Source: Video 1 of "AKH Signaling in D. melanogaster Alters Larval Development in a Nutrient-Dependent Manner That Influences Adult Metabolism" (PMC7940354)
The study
The authors test whether AKH, a glucagon-like peptide made by the corpora cardiaca, plays a part in larval development under different diets, and whether it acts on the prothoracic gland (PG), the gland that makes ecdysteroid hormones.

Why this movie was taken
It belongs to the calcium imaging of the PG. The brain and attached ring gland were dissected from larvae 88-90 h after hatching and kept in saline. The PG driver spok-GAL4 expresses the calcium sensor GCaMP6m; colour codes its signal, warmer meaning more calcium. Left panel: wild-type AKH receptor (AkhR+). Right panel: AkhR1, a loss-of-function deletion of the receptor gene. Confocal, 63x water-dipping objective, one scan every 5 s. The caption gives block 1, 0 to 15 min of a one-hour recording; AKH was pipetted in from t = 5 min over about 1 min (final 1 µM). No clock or scale bar is visible; the bar under each panel is a player slider.

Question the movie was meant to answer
What does calcium activity in PG cells look like before and after AKH is added, and does it differ between the two genotypes in this block?

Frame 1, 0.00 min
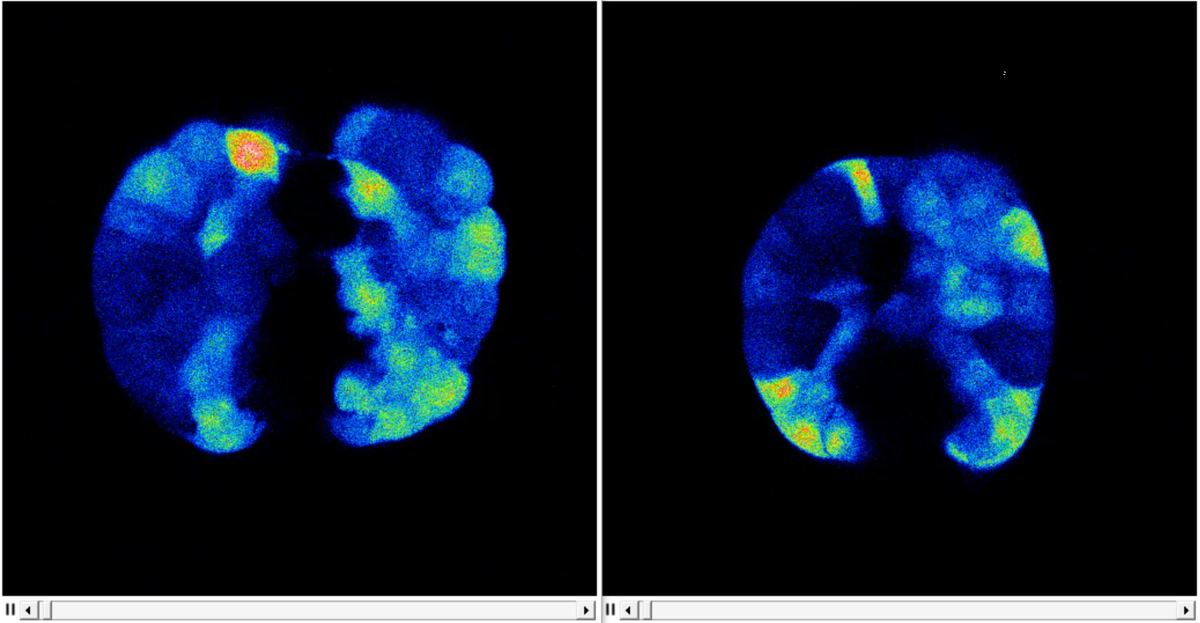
The prothoracic gland is the steroid-making part of the larval ring gland. Its large, polyploid cells convert cholesterol to ecdysteroids, whose pulses time moults and metamorphosis. In other work, calcium signalling in these cells regulates vesicle-mediated ecdysone release (discussed in PMC5295594). The corpora cardiaca, which make AKH, lie in the same ring gland, so AKH could reach the gland locally or through the haemolymph. AkhR is a G-protein-coupled receptor, linked in fat body to cAMP and calcium signalling (PMC11696257). Adding AKH to glands with and without AkhR asks whether the hormone can change PG calcium through this receptor.

AKH has not yet been added, so this is the resting state. In both genotypes, two lobes of GCaMP6m-expressing cells flank an unlabelled centre. It probably holds tissue where spok-GAL4 is silent, such as the corpus allatum, which is anteromedial in the ring (PMC8867211), and the corpora cardiaca, plus the midline passage for heart and gut (PMC8733639). A faint GCaMP6m-positive strand joins the AkhR+ lobes at the anterior midline. Calcium signal is already uneven: in the AkhR+ gland one cell beside the midline is near the top of the scale, while in AkhR1 a few scattered cells are high, and many neighbours in both stay low. The sharp steps at cell borders suggest that cells set their calcium individually, although uneven sensor expression could contribute. One scan cannot show whether the bright cells are spiking or steadily high.

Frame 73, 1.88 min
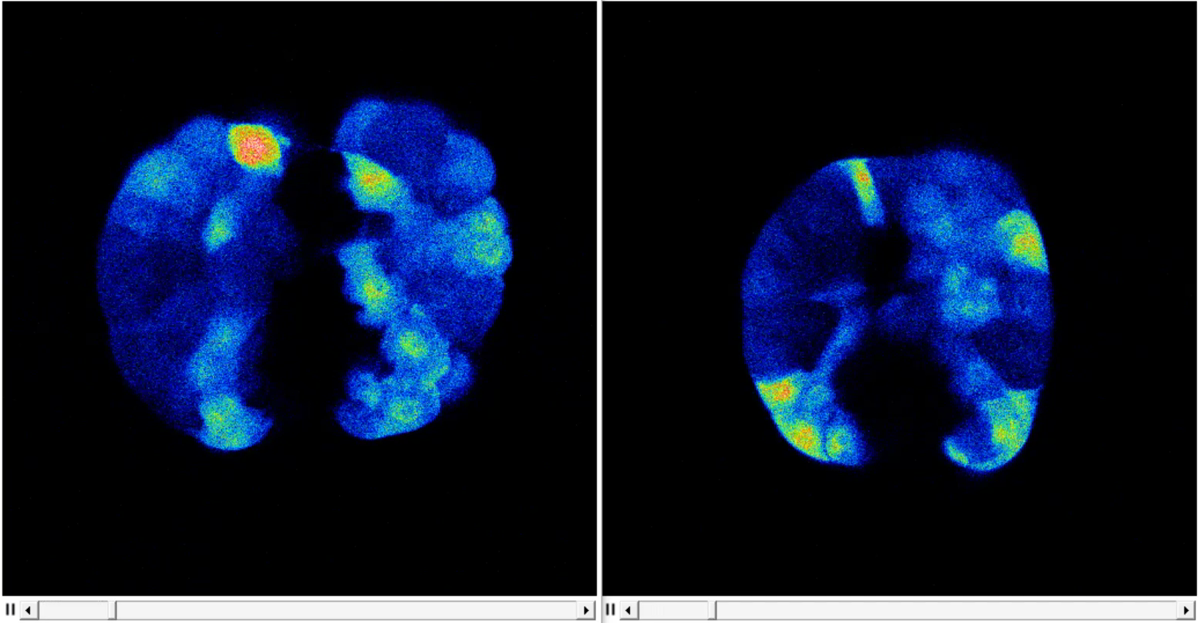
Before AKH, the prothoracic gland is quiet in both genotypes: its cells hold different calcium signals, but none spikes in any of the 5 s scans and no wave passes between neighbours. The bright midline cell in the AkhR+ gland and the scattered bright cells in AkhR1 stay high for nearly two minutes. That is long for a single transient, so these cells probably have sustained high calcium, perhaps from dissection stress, or simply more sensor. Spikes that rise and fall between scans could still be missed.

The main change is in the posterior part of one AkhR+ lobe, where signal falls gradually, mostly in the first minute. The cells' outlines change too, and rounded profiles, probably nuclei, come into view, so tissue drifting through the optical section explains this better than a coordinated calcium drop. Both glands also lose some signal overall, about 8% in AkhR+ and 5% in AkhR1, through drift, bleaching or both; otherwise AkhR1 holds its pattern. Losing AkhR therefore causes no obvious difference in resting activity here, though one gland per genotype cannot settle that.

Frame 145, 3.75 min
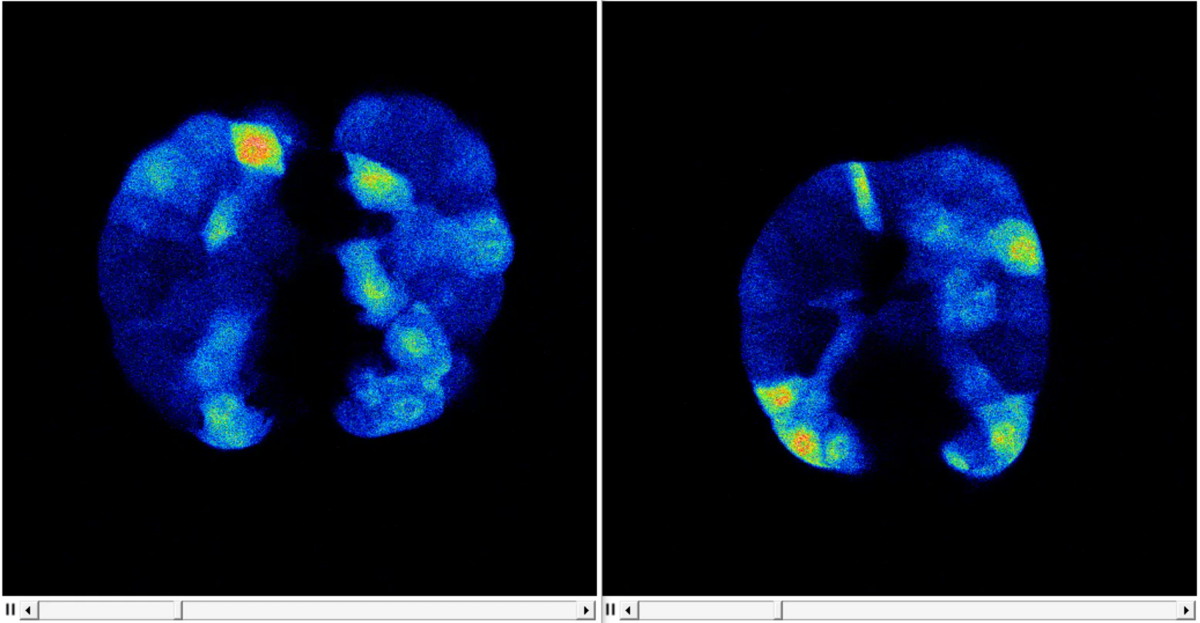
Both glands remain at rest, with AKH still more than a minute away. The same cells stay high and the same neighbours stay low, including the midline cell in AkhR+ and the posterior cluster in AkhR1. No cell visibly spikes and no wave crosses a lobe. Differences that last almost four minutes suggest a stable property of each cell, such as steady calcium or the amount of sensor, rather than slow oscillations caught at different phases, although brief spikes could still be missed.

The changes are gradual. Several AkhR1 cells change outline slightly as the gland shifts, and the rounded profiles in the posterior AkhR+ lobe alter along with their cells' shapes. This supports the earlier reading of tissue drifting through the optical section. Both glands keep losing signal slowly, so that AkhR+ is now about 15% and AkhR1 about 9% below its starting level. Bleaching may add to the drift, and a real slow fall in calcium is not excluded. A response to AKH would therefore need to reverse this decline, with spiking or a rise within cells that keep their shape and in AkhR+ only.

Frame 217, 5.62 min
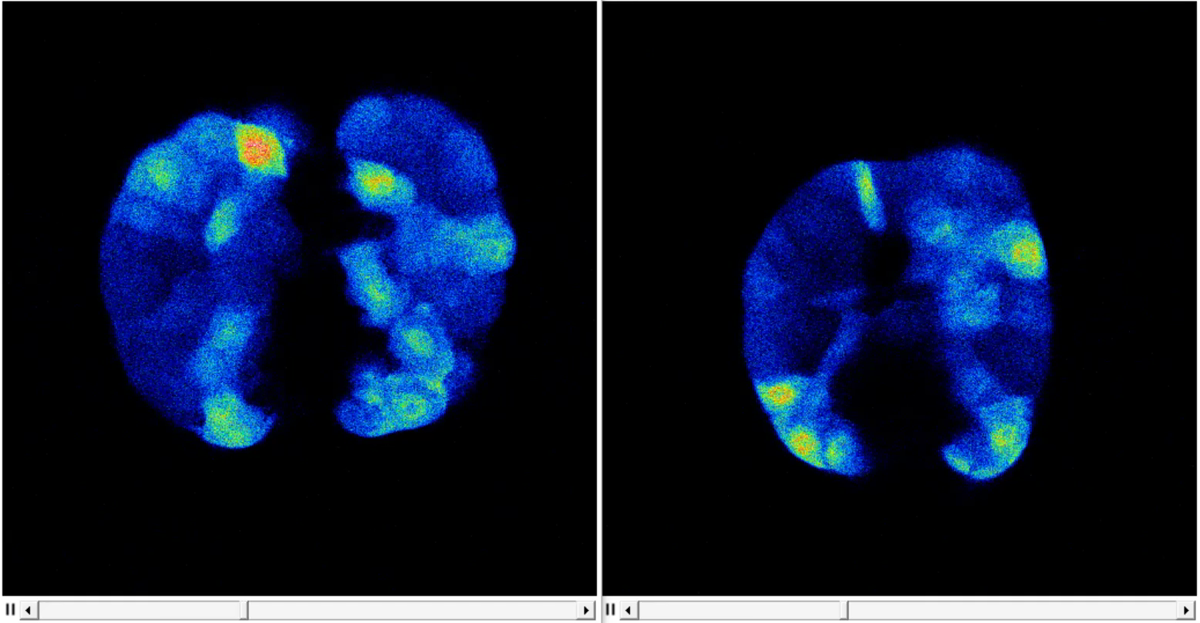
AKH delivery has begun according to the caption, and both glands have just started to brighten, but no cell spikes and no wave spreads. AkhR+ signal first recovers slowly, by about 7% between 3.75 and 5.2 min. This begins before AKH and is accompanied by shifting outlines, so continued drift explains it better than the hormone. At about 5.4 min every AkhR+ cell measured, bright or dim, falls together by about 5% within a scan, then rebounds past its former level by 5.62 min. The AkhR1 gland, which had been fading slowly, rises by about 7% over the same last scans. The same cells stay high and the same neighbours stay low in each gland.

A dip and rise shared by bright and dim cells at the moment of pipetting is probably a disturbance of the preparation, such as a small focus shift, although a calcium rise set off by the disturbance is possible. AkhR signalling cannot explain the part that AkhR1 shares. The peptide is still being added and has probably not reached 1 µM around the cells, so a receptor-dependent response could still build up, and would have to appear in AkhR+ but not AkhR1.

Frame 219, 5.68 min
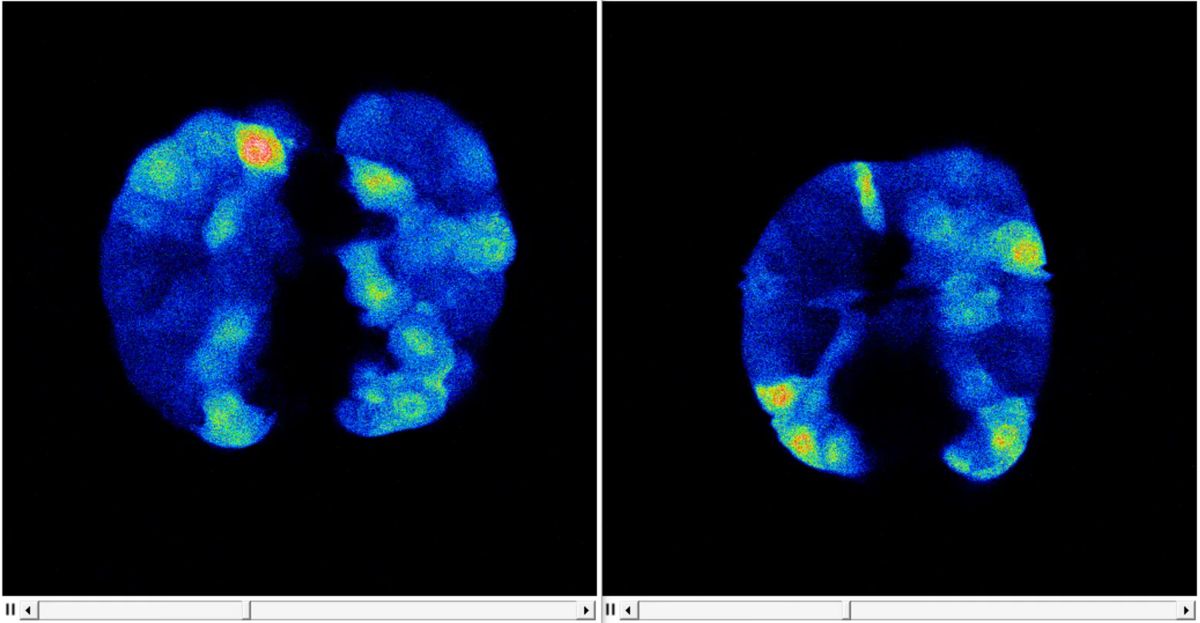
Both prothoracic glands brighten as a whole across this step of about one scan, by roughly 12% in AkhR1 and 6% in AkhR+. Bright and dim cells rise together and the resting pattern is kept, so this is not a few cells spiking. At the same time the AkhR1 gland is jolted while being scanned, so its smooth edge becomes notched at the same level on both flanks and again beside the posterior cluster. Because the line-by-line scan records such a jolt as a sideways step, these notches are not cells contracting or blebbing. The timing fits the AKH being pipetted in, probably stirring the saline around the tissue.

The rise is at least as large in the gland without functional receptor, so AkhR signalling does not account for it. A shift in focus as fluid is added is a simple explanation, and a gland-wide calcium rise triggered by the mechanical disturbance is another that this movie cannot exclude. No quiet cell has switched on separately from its neighbours.

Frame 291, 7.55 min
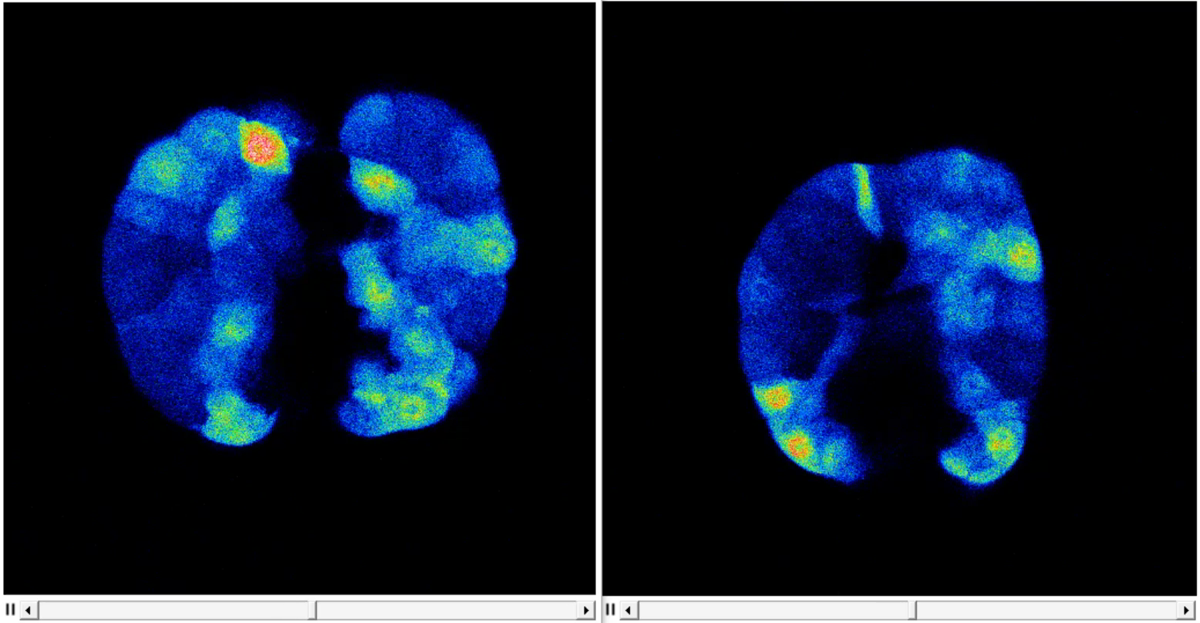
Both prothoracic glands go through a shared, gland-wide rise in GCaMP6m signal around the end of AKH delivery. In AkhR+ it climbs smoothly to about a fifth above its pre-AKH level by about 6.3 min, holds until nearly 7 min and then starts to fall. In AkhR1 it peaks earlier, about a quarter up at 5.95 min, drops back within some 10 s and stays roughly 15% up until the end of the interval. Dim and bright cells rise together in place, no single quiet cell switches on, and no wave crosses a lobe.

The AkhR1 gland is jolted again during this rise, with new notches beside its posterior cells at about 6.04 min, and its signal steps down as the jolts stop. That link, and the presence of the rise without functional AkhR, make pipetting a likelier cause than AKH acting through AkhR. Whether it changed focus or mechanically raised calcium in all cells cannot be told here. In fat body, AKH evokes calcium activity within several seconds through AkhR (PMC11696257). A similarly fast receptor-dependent response is not evident in this gland, although a small one could be hidden under the shared rise.

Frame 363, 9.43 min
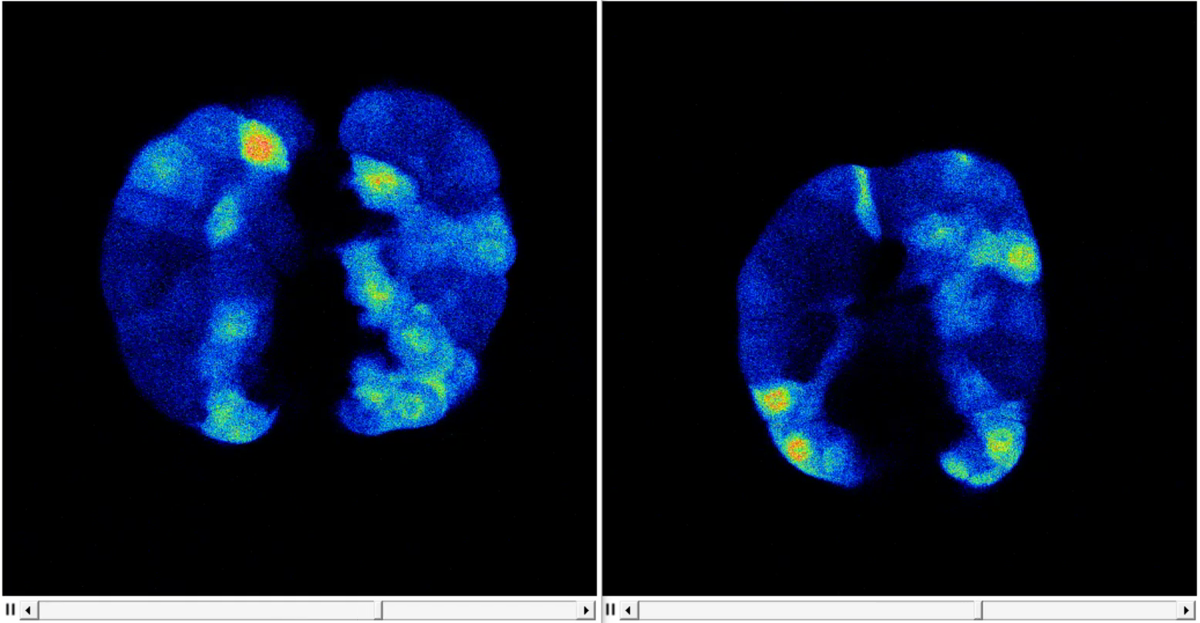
Both prothoracic glands lose the brightness gained around AKH delivery, with no cell responding on its own about three and a half minutes after AKH should have reached full concentration. Between 7.55 and 9.43 min the signal falls by roughly 12% in AkhR+ and 8% in AkhR1, and both are nearly back to their pre-AKH levels. No quiet cell switches on and no wave crosses a lobe, so functional AkhR has not yet produced a visible difference between the glands. If AKH acts on these cells, the effect could be delayed, or it could run through cAMP with little change in calcium. Poor peptide penetration also remains possible.

In AkhR+ the midline cell, the anterior lateral cell and the opposite lateral cell dim most, while the bright cell across the midline barely changes. Because AkhR1 fades over the same minutes, AKH lowering calcium through AkhR is not needed to explain this. The tissue or focus settling after pipetting, with some drift and bleaching, or a disturbance-evoked calcium rise subsiding, would fit both glands.

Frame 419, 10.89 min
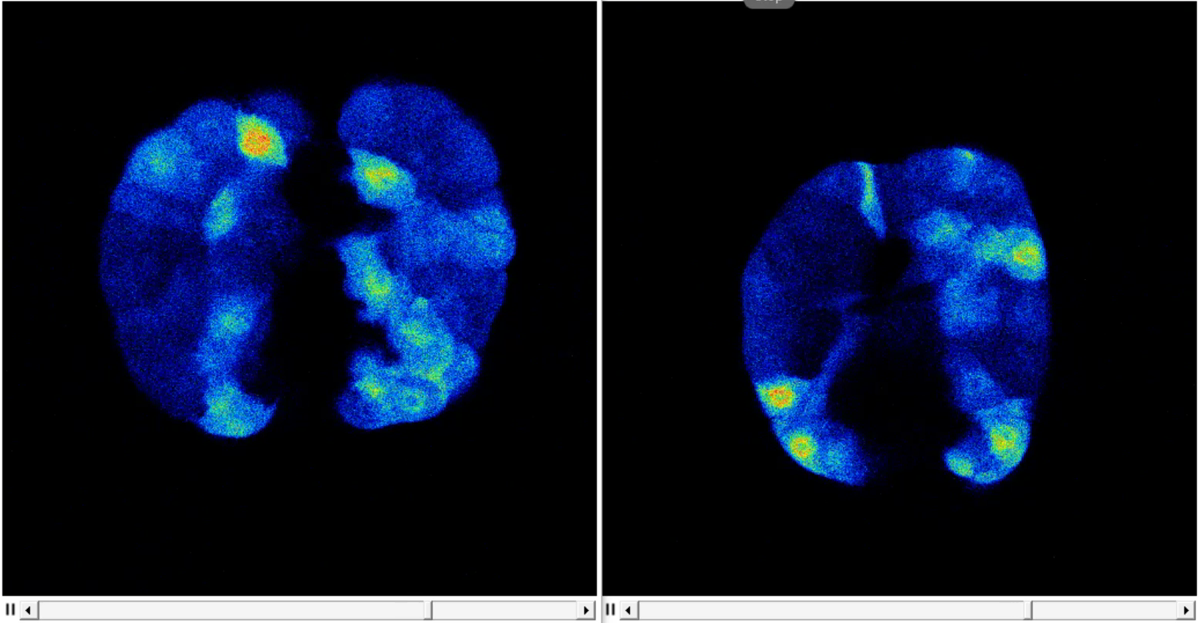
Prothoracic gland cells of both genotypes settle at or slightly below their pre-AKH signal, nearly five minutes after AKH should have reached 1 µM. The gland-wide fade continues but slows, losing about 5% more in each. No quiet AkhR+ cell switches on, no wave crosses a lobe, and the two midline cells lose less than a tenth. Slow penetration is becoming a weaker explanation: AKH is a peptide of only eight amino acids, so once mixed into the saline it should probably diffuse through a small gland within a few minutes. More likely, these cells respond late, signal with little calcium change, or respond only in a different physiological state, but this block cannot separate those options.

The small changes occur with or without the receptor. In AkhR+, the anterior lateral cell and the opposite lateral cell dim a little. In AkhR1, the hindmost bright cell and the posterior edge of the other lobe also fade gradually, as cell outlines shift slightly. The end of the shared rise, with drift and perhaps mild bleaching, still fits better than AkhR signalling.

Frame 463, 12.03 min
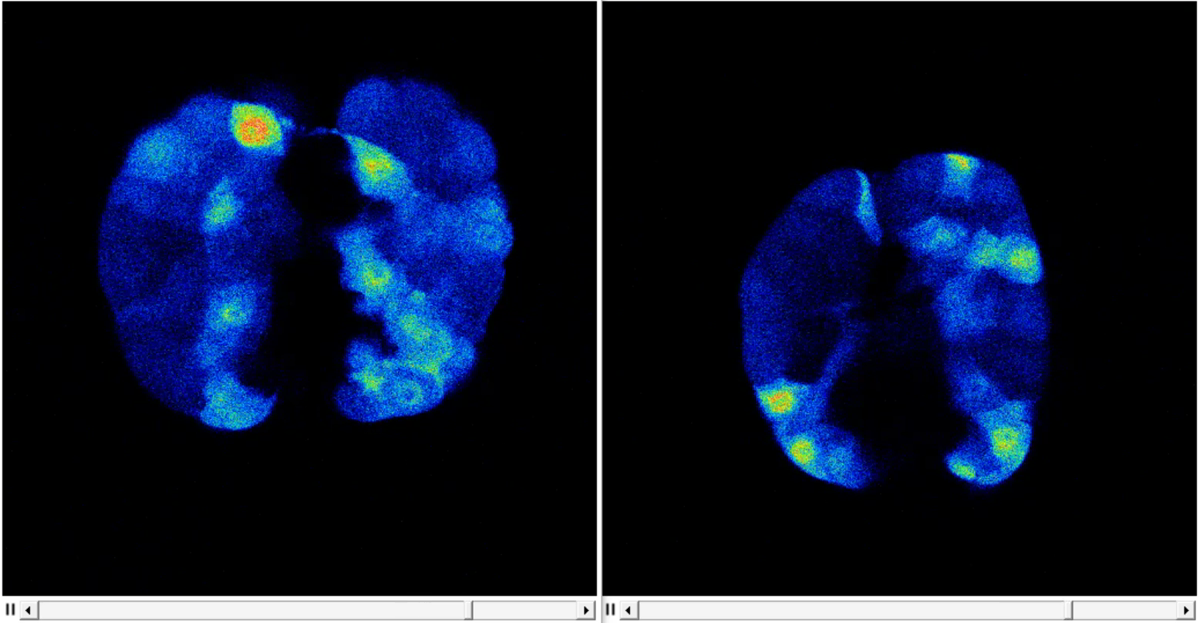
Prothoracic gland cells of both genotypes still show no calcium response about six minutes after AKH should have reached full concentration. The AkhR+ midline cells hold their signal, no quiet cell there switches on, and no wave crosses a lobe.

The clearest change is anatomical. A thin GCaMP6m-positive strand again joins the two AkhR+ lobes across the anterior midline, as it did faintly at the start. It returns as a dim line from about 11.4 min and sharpens abruptly just before 12 min as the gland shifts forward. It is probably a cell process or the edge of a PG cell re-entering the optical section rather than outgrowth. It borders the anterior side of a rounded unlabelled space, which could be the corpus allatum, an anteromedial part of the ring gland (PMC8867211), or the passage for the heart tube.

In AkhR1, the anterior edge cell brightens, mostly in the last step, as the gland shifts and the midline strip shortens. A spontaneous calcium rise is possible, but a change of optical section fits better, and without functional AkhR this is not evidence for AKH signalling through that receptor.

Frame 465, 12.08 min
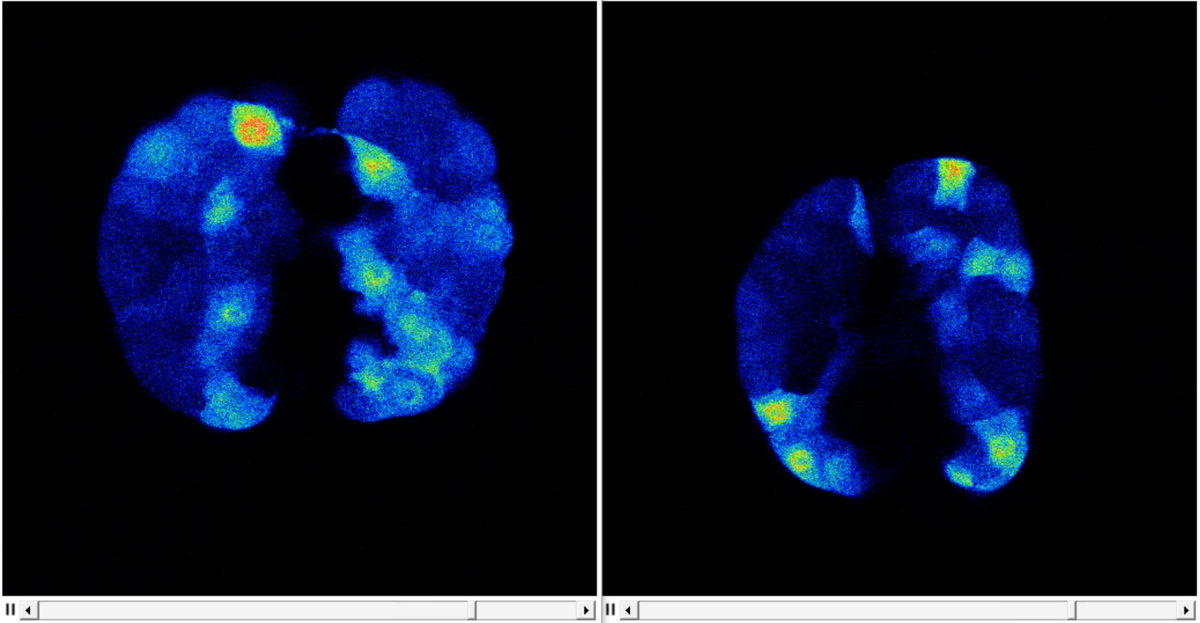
Prothoracic gland cells of both genotypes still show no convincing calcium response to AKH. AkhR+ cells keep the same signals and outlines, with no cell switching on and no wave.

The AkhR1 gland, by contrast, moves abruptly within about one scan. Its outline shifts, the anterior edge cell changes from a small bright tip to a broad, bright wedge, and the lateral cell on the same side dims while the paler cell medial to it narrows. A dark rounded profile in the other lobe becomes clearer, and the two bright posterior cells there hold their signal. Gains and losses arriving together with new cell shapes point to a different optical section, which strengthens that explanation for the anterior cell's earlier brightening. A calcium rise in that cell cannot be excluded, but without functional AkhR it would not be AkhR signalling.

The cause of the movement is unclear; settling of the tissue or a twitch in attached tissue is possible. It comes about six minutes after pipetting should have ended, so AKH delivery is an unlikely trigger.

